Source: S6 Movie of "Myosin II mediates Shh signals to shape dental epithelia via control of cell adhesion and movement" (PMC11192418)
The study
The authors use mouse embryos and cultured mandible tissue to ask how the epithelium of the developing incisor takes its shape, testing the roles of myosin II and Shh signalling in cell adhesion and cell movement.

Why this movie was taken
It is the control, showing normal cell behaviour in a live sagittal mandible slice from an E13.0 K14CreER;R26mT/mG embryo. Cell membranes are green where CreER (driven by the epithelial Keratin 14 promoter) has been active, red where it has not. Single panel, anterior to the left, two-photon microscopy; stacks with 3 µm steps were taken every 5 min. Whether one plane or a projection is shown is not stated. Coloured dots mark tracked cells: green, anterior; orange, posterior basal; yellow, adjacent suprabasal; pink, cyan and gray, other tracked cells. Thin lines are tracks. Printed clock (read as h:min) runs 00:00 to 05:40. Scale bar 20 µm.

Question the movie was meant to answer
How, if at all, do epithelial cells in different regions of the control incisor bud move and change neighbours, and does the tissue's shape change over this time?

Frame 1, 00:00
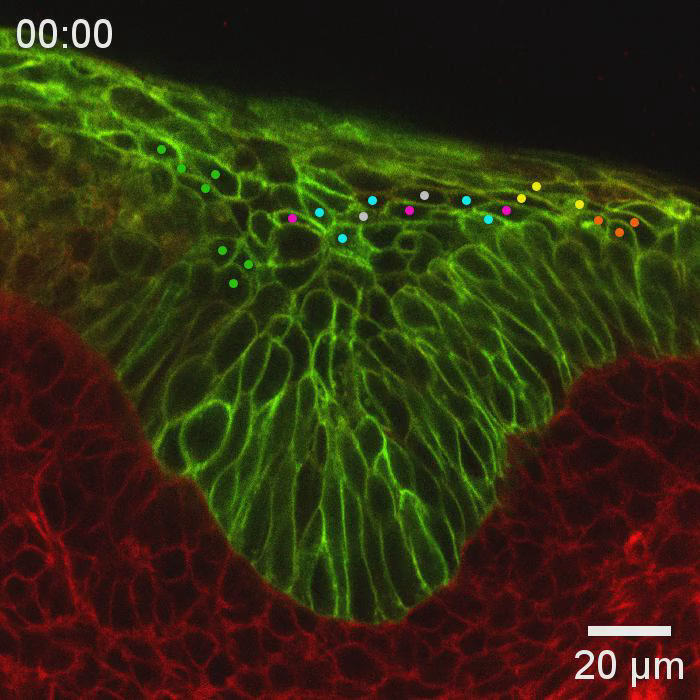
The incisor bud is an epithelial ingrowth from the oral surface into jaw mesenchyme, already well invaginated at E13.0, about 120 µm from surface to tip. Membrane GFP marks cells in which K14-driven Cre has recombined the reporter and fills most of the bud, while the mesenchyme keeps membrane tdTomato, so the tissue boundary is sharp.

The epithelium has distinct layers. Basal cells are tall and narrow, rooted at the mesenchymal border, and fan inward toward the core. Suprabasal cells above them are shorter and more irregular, and cells near the oral surface lie flat and stretched along it. One large, rounded cell near the anterior basal margin may be preparing to divide, though no chromosomes are labelled.

In other tooth and gland buds, suprabasal cells intercalate toward the midline and pull on the basal flanks, helping to narrow the neck and bend the tissue inward. Such movement needs cadherin adhesions that hold cells together yet remodel, and actomyosin tension to drive the remodelling; Shh comes from the tooth epithelium itself.

The tracked cells span the bud's upper part, from the anterior shoulder to the posterior basal edge. Their changing spacing and contacts will test whether neighbours exchange and whether regions move differently. A single time point shows architecture, not motion.

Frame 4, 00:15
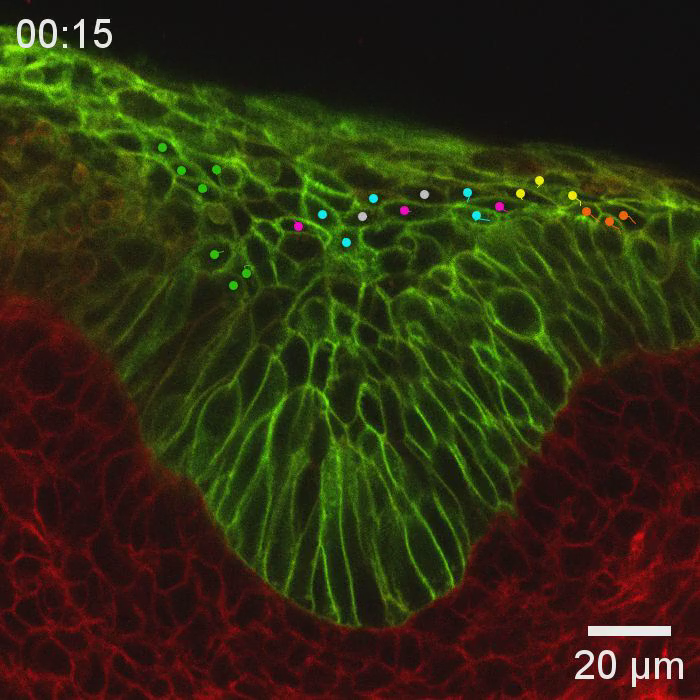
The large rounded cell on the anterior basal margin was indeed mitotic. By 00:10 two smaller round profiles lie side by side in its place at the mesenchymal border, so it has very probably finished cytokinesis. They cannot be picked out at 00:15. Many contacts deeper in the bud also differ at that time, probably because the optical section shifted, so I would not read those differences as neighbour exchange. Another large round cell now appears in the posterior half of the epithelium; it may be entering mitosis or may have come into plane.

The posterior basal cells have begun to move anteriorly, about 3 µm in 15 min, stepwise and as a group. Their spacing to the nearest suprabasal cells ahead has narrowed slightly, while the anterior shoulder cells nearest the surface and the central cells barely move. That argues against whole-slice drift. A pull from tension in the suprabasal layer is possible but untested here. The bud's outline is essentially unchanged.

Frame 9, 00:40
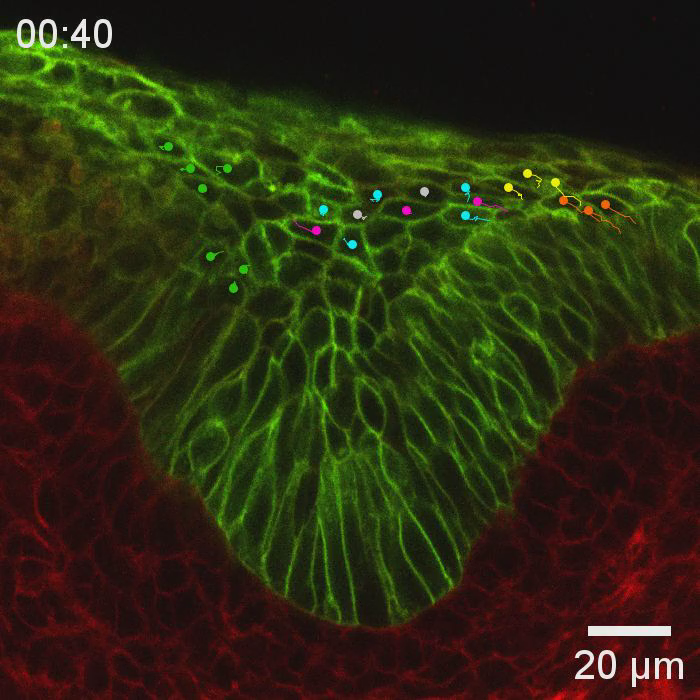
The upper epithelium is now converging on the middle of the bud from both sides. The posterior basal cells advance another 5–6 µm anteriorly and slightly toward the oral surface, still as a group. The suprabasal cells ahead move 3–5 µm, the nearest one fastest, so basal and suprabasal cells probably travel as a coupled sheet. Some anterior shoulder cells near the surface start drifting posteriorly, by up to 2.5 µm, while central cells stay nearly still. Opposed motions rule out slice drift.

Intercalation may be starting: one pink-tracked cell on each side moves about 5 µm inward toward the gap between two cyan-tracked neighbours, and each cyan pair spreads by 1–2 µm. Neither exchange is complete. Cadherin contacts must be remodelling there, perhaps under actomyosin tension, which this movie does not measure.

A basal cell on the anterior flank rounds up, then gives way to smaller profiles by 00:35, probably dividing. The posterior round cell's fate is unclear because the plane may have shifted. The bud keeps its depth.

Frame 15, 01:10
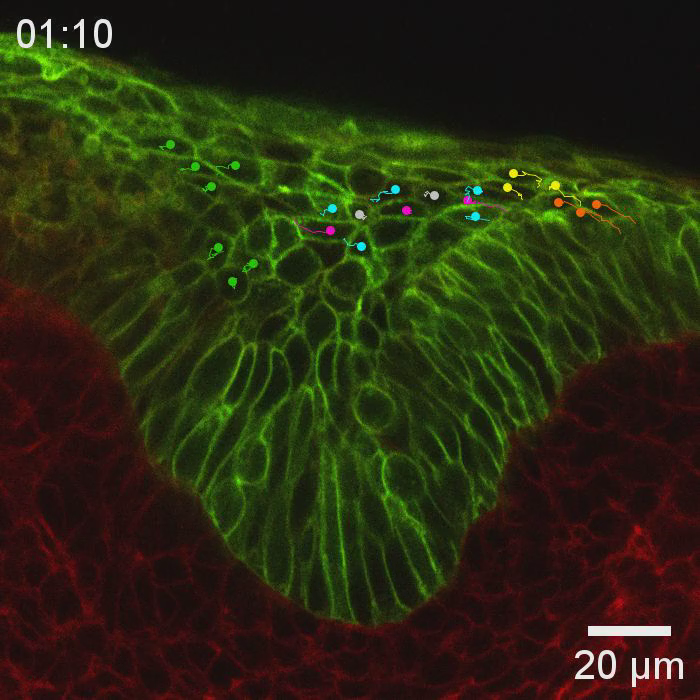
Suprabasal cells are now slipping between one another on the posterior side. The pink-tracked cell there moves about 2.5 µm anteriorly while its two cyan-tracked neighbours shift 2.5–3 µm posteriorly, so it draws level with the pair and ends about 2 µm ahead of it. That is clear interdigitation, but the lead is smaller than a cell's length, so a full neighbour exchange is not shown. Cells sliding past one another must dismantle and rebuild contacts, which rigid sheet movement does not require. The anterior counterpart advances 3–4 µm, but its pair moves the same way, so that exchange remains partial.

Convergence continues with a changed balance. The posterior basal group slows to 1–2 µm in 30 min, and only one suprabasal cell ahead of it moves substantially (about 3.5 µm), which weakens the idea of a uniformly coupled sheet. Most anterior shoulder cells move 1–3 µm posteriorly, the deeper ones also toward the surface.

Division adds to the remodelling. A basal cell on the anterior flank, deeper than the earlier ones, rounds by 00:55 and is two abutting round profiles at 01:05, which lengthen by 01:10, so the daughters are probably rejoining the basal layer. A suprabasal cell beside the anterior pink-tracked cell also rounds, then relaxes, but the membrane beside it at 01:10 was already its border with a neighbour, so it shows no division. Another cell, deep in the core, rounds by 00:55 and stays round. Bud depth is unchanged.

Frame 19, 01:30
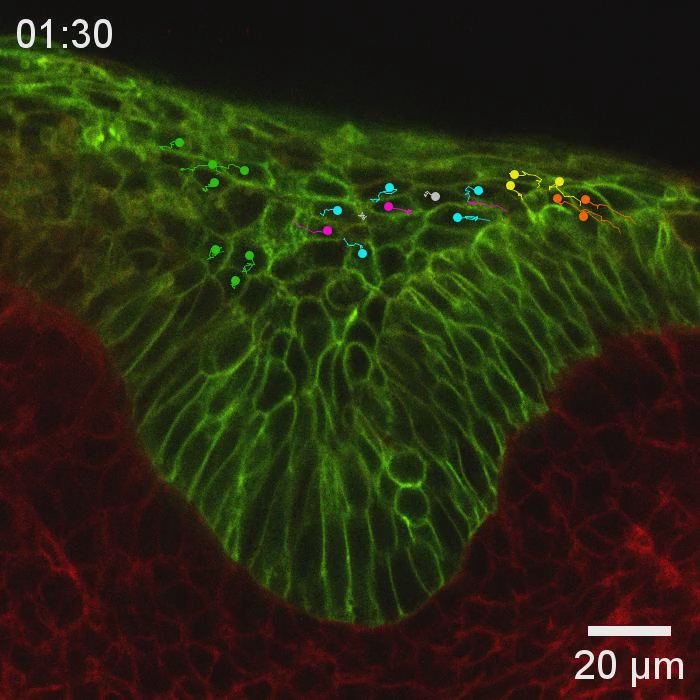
Rearrangement now centres on the middle of the suprabasal layer. The central pink-tracked cell, nearly still until now, moves about 4.5 µm anteriorly, while its anterior counterpart stalls. The gap between them shrinks from about 19 to 16 µm as the cyan-tracked cells above and below spread by 1 µm or less, the geometry of intercalation but still incomplete. The gray-tracked cell between them narrows in section and is lost after 01:20. Contacts around it stay recognisable, so it was probably squeezed out of the optical plane by its converging neighbours rather than lost through a jump of the whole slice.

Posteriorly, the interdigitating pink-tracked cell can no longer be followed after 01:15, when it leads its cyan pair by only about 2 µm. The deeper cyan cell then jumps about 4 µm anteriorly, so that lead is not held.

Convergence has become lopsided. Upper anterior shoulder cells still move 1–4 µm posteriorly, but only one posterior basal cell advances clearly, by about 3 µm, and the yellow-tracked cells stall or slip back. The mesenchymal shoulder behind the bud stands 1–3 µm closer to the surface, a slight steepening of the posterior flank.

Deep in the posterior half, a rounded cell is replaced by two abutting round profiles at 01:25, very probably daughters. Bud depth holds.

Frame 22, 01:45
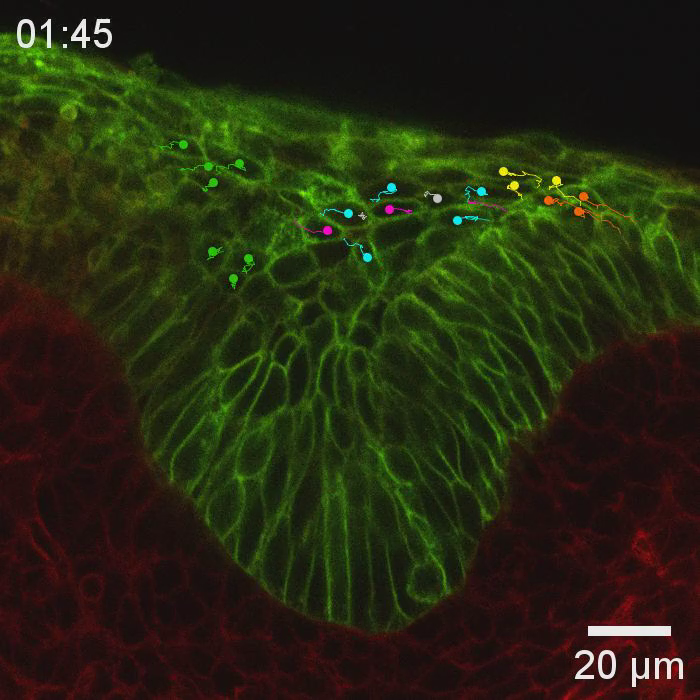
The central intercalation pauses while contacts around it keep shifting. The two pink-tracked cells stay about 16 µm apart, and the cyan-tracked cells above and below the gap between them spread no further; instead they slide posteriorly by about 2.6 and 1.5 µm. The exchange is therefore not progressing steadily, and its contacts may be remodelled in bursts.

Posterior advance continues unevenly: two basal cells gain about 1.5–2 µm and the leading yellow-tracked suprabasal cell about 2.7 µm, while its neighbours barely move or slip back. Anteriorly, one shoulder cell near the surface moves about 1 µm inward, but two others retreat 1–2 µm, so convergence there has stalled.

The fate of the deep daughters is not shown. The optical plane jumps between 01:30 and 01:35, when contacts change in epithelium and mesenchyme together; one round profile remains until 01:40 and then is lost at a second, smaller jump. A separate round cell becomes clear at the basal margin near the tip, possibly mitotic.

The tip reaches only about 1 µm deeper, while the bud just above it measures 3–4 µm broader. Because the broadening comes in steps at the two jumps, growth cannot be separated from a change of section here.

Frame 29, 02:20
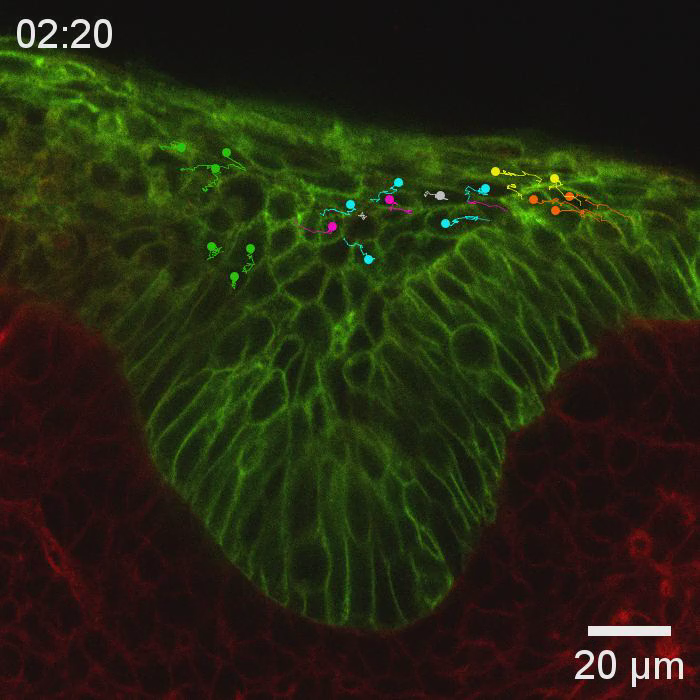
The posterior basal cells surge again, advancing 3.5–5.5 µm anteriorly while the yellow-tracked suprabasal cells still followed move only about 2 µm or less. The leading basal cell is now some 5 µm ahead of the rear suprabasal one, so the layers slip past each other, further weakening the coupled-sheet idea and suggesting that their contacts are being remodelled.

In the centre, the cyan-tracked cells flanking the stalled exchange spread by about 2 µm, mainly toward and away from the oral surface. The pink-tracked cells still stay about 15 µm apart, so the exchange remains incomplete. The posterior cyan pair separates by nearly 4 µm, its deeper cell moving anteriorly. Anterior shoulder cells show no shared inward movement, and one retreats about 4 µm while rising toward the surface.

The posterior flank is steepening: the mesenchymal shoulder behind the bud rises by up to 4 µm toward the oral surface, while the tip dips about 1 µm by 02:00 and returns. So the bud's posterior lip changes more than its depth.

The round cell near the tip fades after 02:10 without visible daughters, as the plane shifts slightly. A tall cell mid-depth in the posterior flank has been rounding since about 02:05 and is spherical by 02:15, the shape of a cell entering mitosis.

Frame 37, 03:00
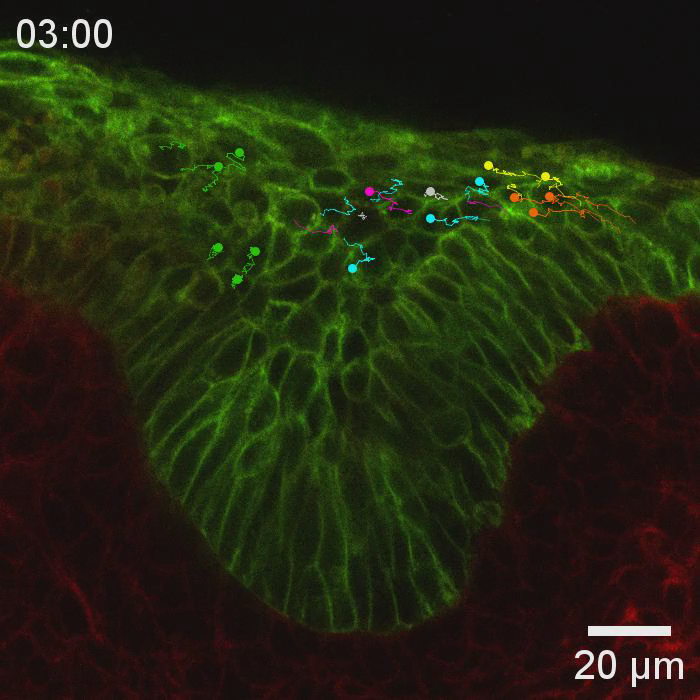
The posterior epithelium keeps advancing while the anterior shoulder resumes its inward drift, so convergence is two-sided again. The three posterior basal cells move 4.5–5.5 µm anteriorly and the yellow-tracked suprabasal cells about 2 µm, so the layers keep slipping past each other. The tracked shoulder cells still followed move roughly 1–3 µm posteriorly. These opposed motions still rule out simple drift.

The central exchange restarts. From about 02:35 the central pink-tracked cell moves some 5 µm anteriorly and toward the surface. Its anterior counterpart edges posteriorly, closing their gap from about 15 to 13.5 µm by 02:45, while the cyan-tracked cells flanking it spread by about 1.5 µm. This fits intercalation in bursts, but three of these tracks end between 02:45 and 02:55, when many contacts also change, so completion cannot be judged.

The rounded cell in the posterior flank divides. At 02:30 two abutting round profiles take its place, and they lengthen among the tall cells from about 02:45, so the daughters are probably rejoining the layer.

The bud is also changing shape. The posterior mesenchymal shoulder rises about 5 µm, and the bud just above its tip broadens by about 5 µm, from 57 to 63 µm, while the tip deepens by only about 1 µm. The fastest part falls at 02:45–03:00, so a plane shift may add to it, but the direction continues the earlier steepening.

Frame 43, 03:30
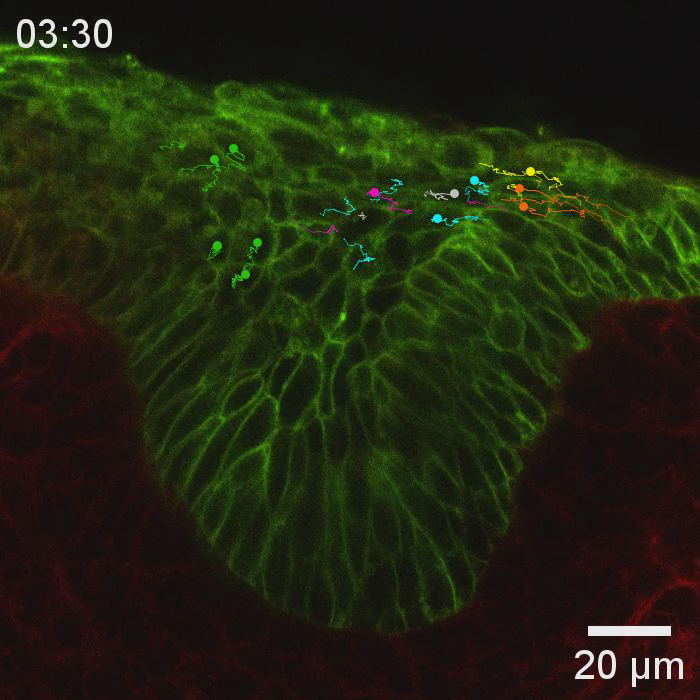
The posterior flank keeps feeding cells toward the middle, and a suprabasal cell now moves in the opposite direction. One basal cell advances about 7 µm anteriorly and 2 µm toward the surface, roughly 14 µm/h. Another gains about 2.5 µm after a brief reversal, and the leader gains about 3.5 µm before tracking ends. The rear yellow-tracked suprabasal cell also moves about 3.5 µm anteriorly, so basal cells overtake their neighbours by differing amounts.

The gray-tracked cell stays put until 03:15, then travels nearly 6 µm posteriorly into the space between the two cyan-tracked cells. This fits intercalation, probably requiring rapid contact exchange, but the cyan cells do not spread apart as it enters, so a change in plane could contribute.

Anterior shoulder cells diverge: the upper pair retreats 1–1.5 µm, while one deeper cell advances about 2 µm. Convergence is again mainly posterior.

The posterior flank bulges outward at mid-depth by about 5 µm, and the bud just above its tip broadens by about 3 µm. Most of this builds up steadily from 03:00, so it is probably real reshaping. A notch higher on the same flank fills abruptly by 03:30, when mesenchymal contacts also change, and that part may be a plane shift. The posterior shoulder pauses, and bud depth holds.

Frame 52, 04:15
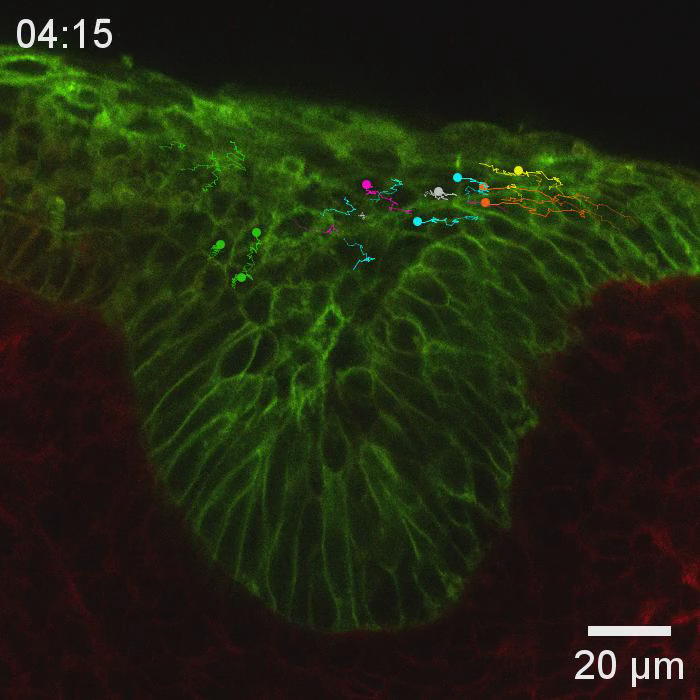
The posterior basal cells now advance in step, both moving about 9 µm anteriorly in 45 min, close to 12 µm/h. The deeper one has more than doubled its pace, while the upper one roughly keeps its own. The rear yellow-tracked suprabasal cell gains only 3 µm, so the leading basal cell is now about 8.5 µm ahead of it. The basal cells also close on the upper cyan-tracked cell, from about 11 to 6 µm, compacting the middle of the bud. Such slippage probably needs continual contact turnover.

The gray-tracked cell reverses and travels 3.5–4 µm anteriorly with its two cyan-tracked neighbours. They now spread by about 1.5 µm while it stays between them, which makes its insertion more convincing, though contacts are not resolved well enough to prove it.

The deeper anterior shoulder cells share no inward motion, so convergence remains posterior. The upper posterior border shifts about 5 µm inward and the mesenchymal shoulder rises another 4–5 µm, mostly gradually, which favours real narrowing over a plane effect. Bud depth holds.

In the core, cells become irregular and membrane GFP gathers in a compact clump by 04:05–04:15. Crumpling or fragmenting cells would look like this, but so would several membranes cut obliquely.

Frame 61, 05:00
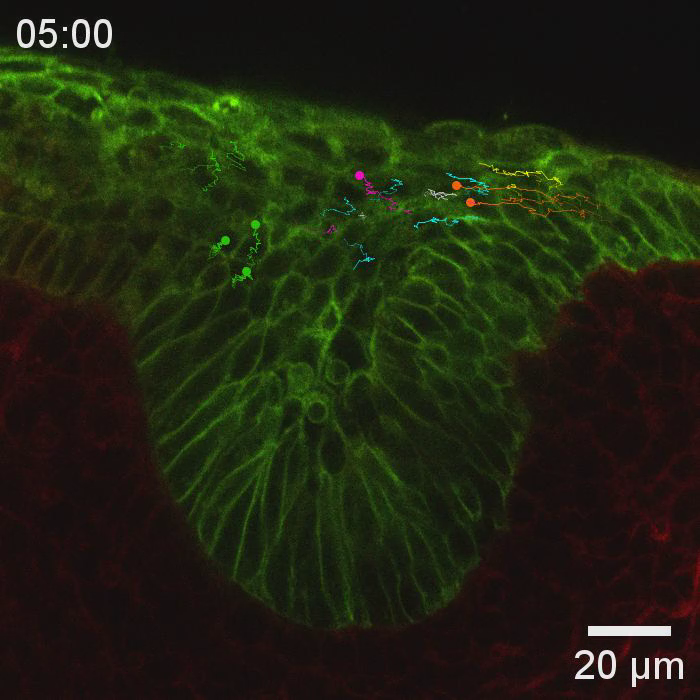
The posterior epithelium keeps converging on the middle of the bud, now with unequal speeds among its basal cells. The upper tracked cell advances about 6.5 µm anteriorly, fastest from about 04:30, and its deeper neighbour about 3.5 µm. The upper cyan-tracked cell moves ahead at a similar pace until its track ends, so the gap between it and the upper basal cell stays near 6–7 µm. The compaction seen there has not continued. The gray-tracked cell moves only about 2.5 µm before its track ends, so the basal cell gains roughly 3 µm on it, consistent with continued contact turnover.

The pink-tracked suprabasal cell and the deeper anterior shoulder cells shift about 1.5–3 µm, mostly toward the surface. Two shoulder cells also drift slightly posteriorly, restoring weak two-sided convergence. The upper posterior border moves inward by 3–5 µm and its mesenchymal shoulder rises by a similar amount, making local neck narrowing more credible. Bud depth holds.

Round bodies about 5–7 µm across gather in the core from 04:20, where membrane had clumped before, and several persist to 05:00. They are smaller than the rounded mitotic cells and do not arise as a matched pair, so fragments of dying or extruded cells seem likelier than daughters; no death marker is present. A larger round cell low in the posterior flank, seen at 04:20–04:35, shrinks to a small irregular ring and is lost, possibly a mitotic cell leaving the plane.

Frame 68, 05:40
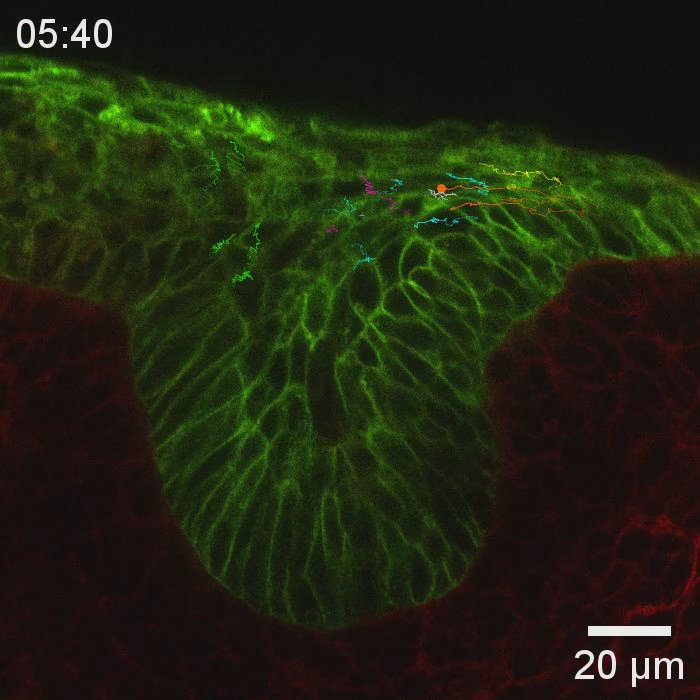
The posterior basal cells are still converging on the middle of the bud, but their advance slows. The upper one gains about 3.7 µm anteriorly and the deeper one about 5 µm, all by 05:20; the deeper cell then slips back about 1 µm before its track ends. One anterior shoulder cell moves about 2 µm posteriorly and rises toward the surface, while another retreats slightly, so inward motion there remains weak.

The posterior neck border shifts inward by roughly 7 µm while the anterior border moves only about 2 µm, in the opposite direction, fitting asymmetric narrowing. About 5 µm of this builds up by 05:20 without an unusual change in contacts. The last 2 µm comes in the final frame, after a 10 min gap and with an abrupt change in contacts, so a plane shift may account for that part. The core's round bodies dwindle to one by 05:20 and are gone by 05:25, while neighbouring contacts stay continuous, so they probably broke down, were cleared or moved out of section.

Over the movie, the posterior basal tracks cover 40 µm or more while bud depth barely changes, so here rearrangement and neck narrowing outpace deepening. In molar placodes, similar centripetal movement depends on actomyosin tension and cadherin contacts (PMC4784948); neither is measured here.

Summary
The incisor bud is a stratified epithelial ingrowth, with tall basal cells fanning from the mesenchymal border toward smaller suprabasal cells. It reshapes mainly by moving and rearranging these cells. Posterior basal cells move anteriorly throughout, in surges of up to about 14 µm/h, strongest before 00:40 and at 03:00–04:15. The two followed longest cover about 40 and 47 µm, 7–8 µm/h on average. Suprabasal cells ahead are slower, so the layers slip past each other. Anterior shoulder cells move much less; the upper ones drift inward early and again around 03:00, and the deeper ones rise by 2–10 µm. Central cells intercalate fitfully from 00:15 to 03:00. Basal or deep cells divide, with paired daughters at 00:10, 00:35, 01:05, 01:25 and 02:30.

Oral-surface-to-tip depth changes by only a few micrometres. Instead the shoulders rise toward the surface, the upper flanks narrow and the tip broadens, turning a V-shaped bud into a rounder one. In molar placodes, actomyosin tension and cadherin contacts support suprabasal intercalation that bends the tissue (PMC4784948); neither is measured here.

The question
The movie answers it partly. Regional movement is clear: posterior basal cells advance far, while anterior cells make smaller, often reversing movements (00:00, 02:20, 03:30, 05:40). Neighbour change is well supported but not resolved contact by contact. The rearmost basal cell starts about 13 µm behind a yellow-tracked suprabasal cell and is about 3 µm ahead of it by 03:30. The two central pink-tracked cells approach from 28 to 15 µm by 02:20, but their exchange is not seen to finish.

Shape does change: between 00:00 and 05:40 the mid-upper bud narrows from about 101 to 85 µm, almost entirely from the posterior side, and the bud 15 µm above its tip broadens from about 50 to 67 µm. Plane shifts, clearest at 00:15, 01:35 and 05:40, make exact amounts uncertain, but most of the change builds up between them. Another control of the study shows posterior tracks of about 30 µm. In its myosin II mutant movie, posterior basal cells reverse repeatedly and gain only about 6–9 µm, consistent with a role for myosin, though that is one bud. This movie alone tests neither myosin nor Shh.

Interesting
1. The posterior mesenchymal shoulder rises progressively, by about 19–25 µm, while the tip deepens by only about 3 µm. The bud may therefore deepen relative to its flanks. In salivary glands and molars, peripheral cells climb relative to central ones (vertical telescoping, PMC7217937), and the rising anterior shoulder cells would fit that. I am moderately confident; thinning of the neighbouring epithelium or pushing mesenchyme could contribute. Tracking both tissues in full 3D stacks, and separating them surgically, would test this.

2. The posterior wall probably both slides and leans. The basal part of its tall cells shifts about 16–20 µm anteriorly, the inner part about 20–31 µm, and the tracked points 40 µm or more, while the anterior wall shifts about 3 µm. In molars, shoulder cells reach toward the midline while staying anchored to the basal lamina (PMC4784948). Confidence is moderate, because whole cells are not outlined. Sparse membrane labelling with a nuclear marker would separate tilt from translocation.

3. A dark, elongated area about 17–20 µm long lies in the bud core at 05:40, between cells fanning from both sides. Its tdTomato signal is about twice as high relative to GFP as in surrounding cells, which favours a weakly recombined cell over an empty gap. Smaller dark areas lie nearby from about 04:05. Confidence is low. Extracellular dye, together with cadherin and nuclear staining, would test it.

